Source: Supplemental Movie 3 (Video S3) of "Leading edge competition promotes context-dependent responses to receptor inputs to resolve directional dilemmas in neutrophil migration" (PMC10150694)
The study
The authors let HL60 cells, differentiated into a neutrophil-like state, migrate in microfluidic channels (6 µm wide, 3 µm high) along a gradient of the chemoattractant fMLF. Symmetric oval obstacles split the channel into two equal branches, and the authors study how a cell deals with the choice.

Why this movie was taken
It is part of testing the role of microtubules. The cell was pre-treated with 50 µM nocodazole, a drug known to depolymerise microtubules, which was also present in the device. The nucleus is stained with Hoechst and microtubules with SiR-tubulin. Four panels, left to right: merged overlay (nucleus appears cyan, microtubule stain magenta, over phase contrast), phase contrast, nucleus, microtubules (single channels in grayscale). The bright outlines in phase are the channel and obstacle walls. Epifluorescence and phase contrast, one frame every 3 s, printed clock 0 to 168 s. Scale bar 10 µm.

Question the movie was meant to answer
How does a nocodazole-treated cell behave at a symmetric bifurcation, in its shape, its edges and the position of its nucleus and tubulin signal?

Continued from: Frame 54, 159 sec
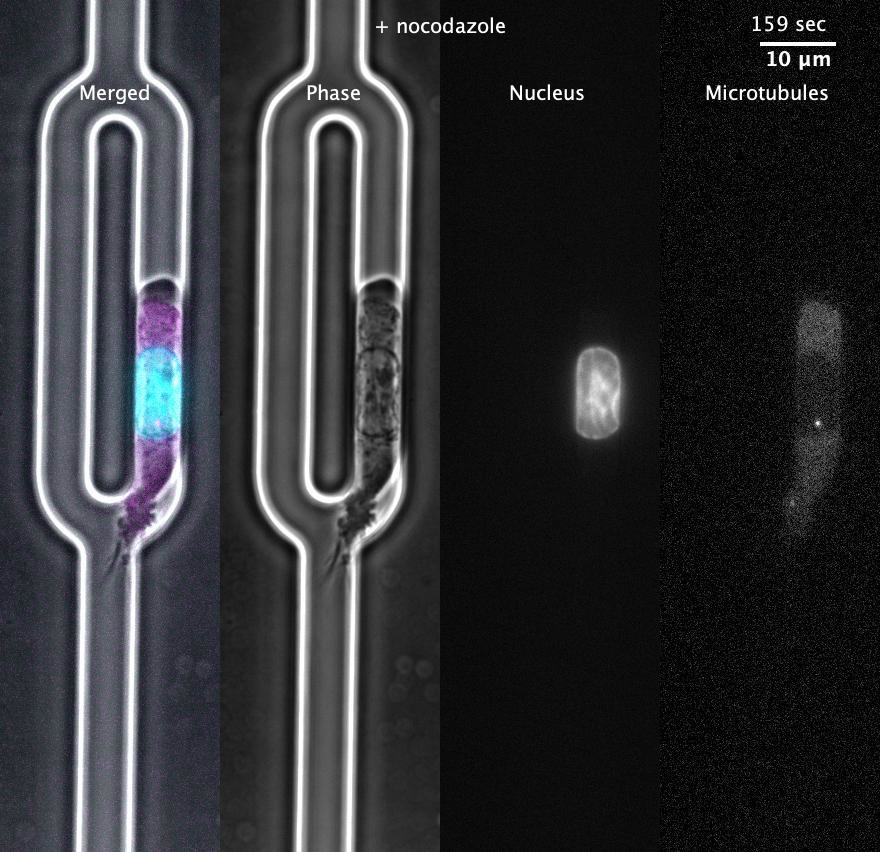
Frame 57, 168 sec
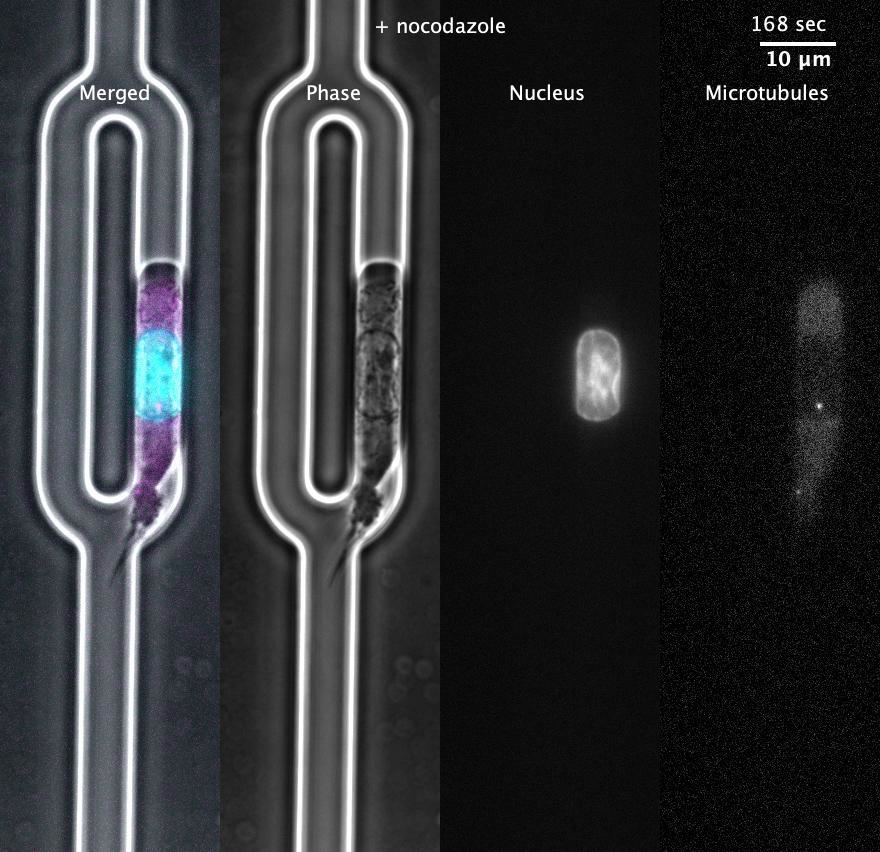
The cell settles back into ordinary one-front crawling in the right branch, with its nucleus in tow. The front, the nucleus and the tubulin punctum at the nuclear rear each advance about 2.4 µm in 9 s (16 µm/min), close to the speed before the fork. The leading edge changes from domed to flat by 165 s, so actin assembly probably evens out across the channel.

The tail is still at the fork and gains only 1–1.5 µm, so the cell stretches slightly. The rear's earlier speed-up therefore did not last, which weakens the idea that merging two rears freed contractile force; stepwise adhesion release fits better. Its beads are taken up and the strands draw into one tapered tail.

The second punctum follows this slower rear, and no filaments appear. Under nocodazole, this cell protruded into both branches, chose one and retracted the other without breaking up, though one cell cannot show how reliably or quickly that occurs compared with untreated cells.

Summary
A neutrophil-like cell crawls by coupling front actin assembly to actomyosin contraction at the rear; these roles are inferred here, since neither was labelled. Under nocodazole, this cell enters the fork as one polarised unit at about 16 µm/min (0–18 s), with its nucleus close behind the front. It meets the obstacle at about 27–30 s, spreads sideways and divides its front by 48 s. Both edges then advance at about half the rear's speed, the left leading by 1–2 µm, while the soft nucleus bends around the obstacle and shifts left (60–81 s). Symmetry breaks when the leading left front stops at 75 s; the right, moving on at about 14 µm/min without a sudden surge, passes it from about 78 s. The nucleus turns back from about 87 s and follows the right front. The left arm holds until about 99 s, retracts, and merges with the tail by 153 s. By 168 s the cell again has one front and one lagging tail. Competition for polarity signals, actin or membrane tension could explain the choice; the movie does not distinguish them.

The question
Partly answered. This treated cell stays intact, forms two fronts (48–75 s), breaks symmetry (75–90 s), retracts the loser (99–153 s) and resumes one-front crawling. Its nucleus moves from about 2 µm behind the front, through the left half of the fork, to about 9 µm behind the winning front. Tubulin stays diffuse with two puncta and no visible filaments, whereas the study's untreated cell has a bright focus and array behind the nucleus. Resolution therefore needed no visible microtubule array, unlike in dendritic cells, where nocodazole at a junction often caused entanglement or rupture [PMC7265309]. The untreated cell also resolves the fork, but its losing arm pauses under 10 s and is absorbed in about 30 s, against some 24 s and 50 s here. One cell of each kind cannot show that nocodazole causes the difference, and a few undetected microtubules remain possible.

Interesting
The front that leads first loses, here and in the untreated cell, and here the nucleus moves into the losing side just as its front stalls. It may obstruct flow there, or merely follow the early leader. In the untreated cell the tubulin focus shifts toward the eventual winner before that front leads, a cue apparently missing here. Confidence is low from two cells; correlate early lead, nuclear side and centrosome side with the winner across many cells, and compare enucleated cytoplasts.

The tail keeps pace early but lags after the choice, beaded and trailing strands. The untreated cell's compact tail also pauses at the fork, for about 30 s against roughly 60 s here, so the pause itself is not a nocodazole effect; its length and beading might be, perhaps through RhoA-driven contraction, which microtubule loss raises in neutrophils [PMC8595366]. Image myosin and a RhoA reporter, block integrins and inhibit ROCK in both conditions.

Two tubulin puncta separate: one stays with the nuclear rear throughout, blurred at 102–132 s, and the other stays with the cell's rear. The first is probably a centrosome, the second perhaps dye aggregate. Confidence is moderate for their paths and low for their identity; test with a centrin or pericentrin marker and fixed tubulin staining.

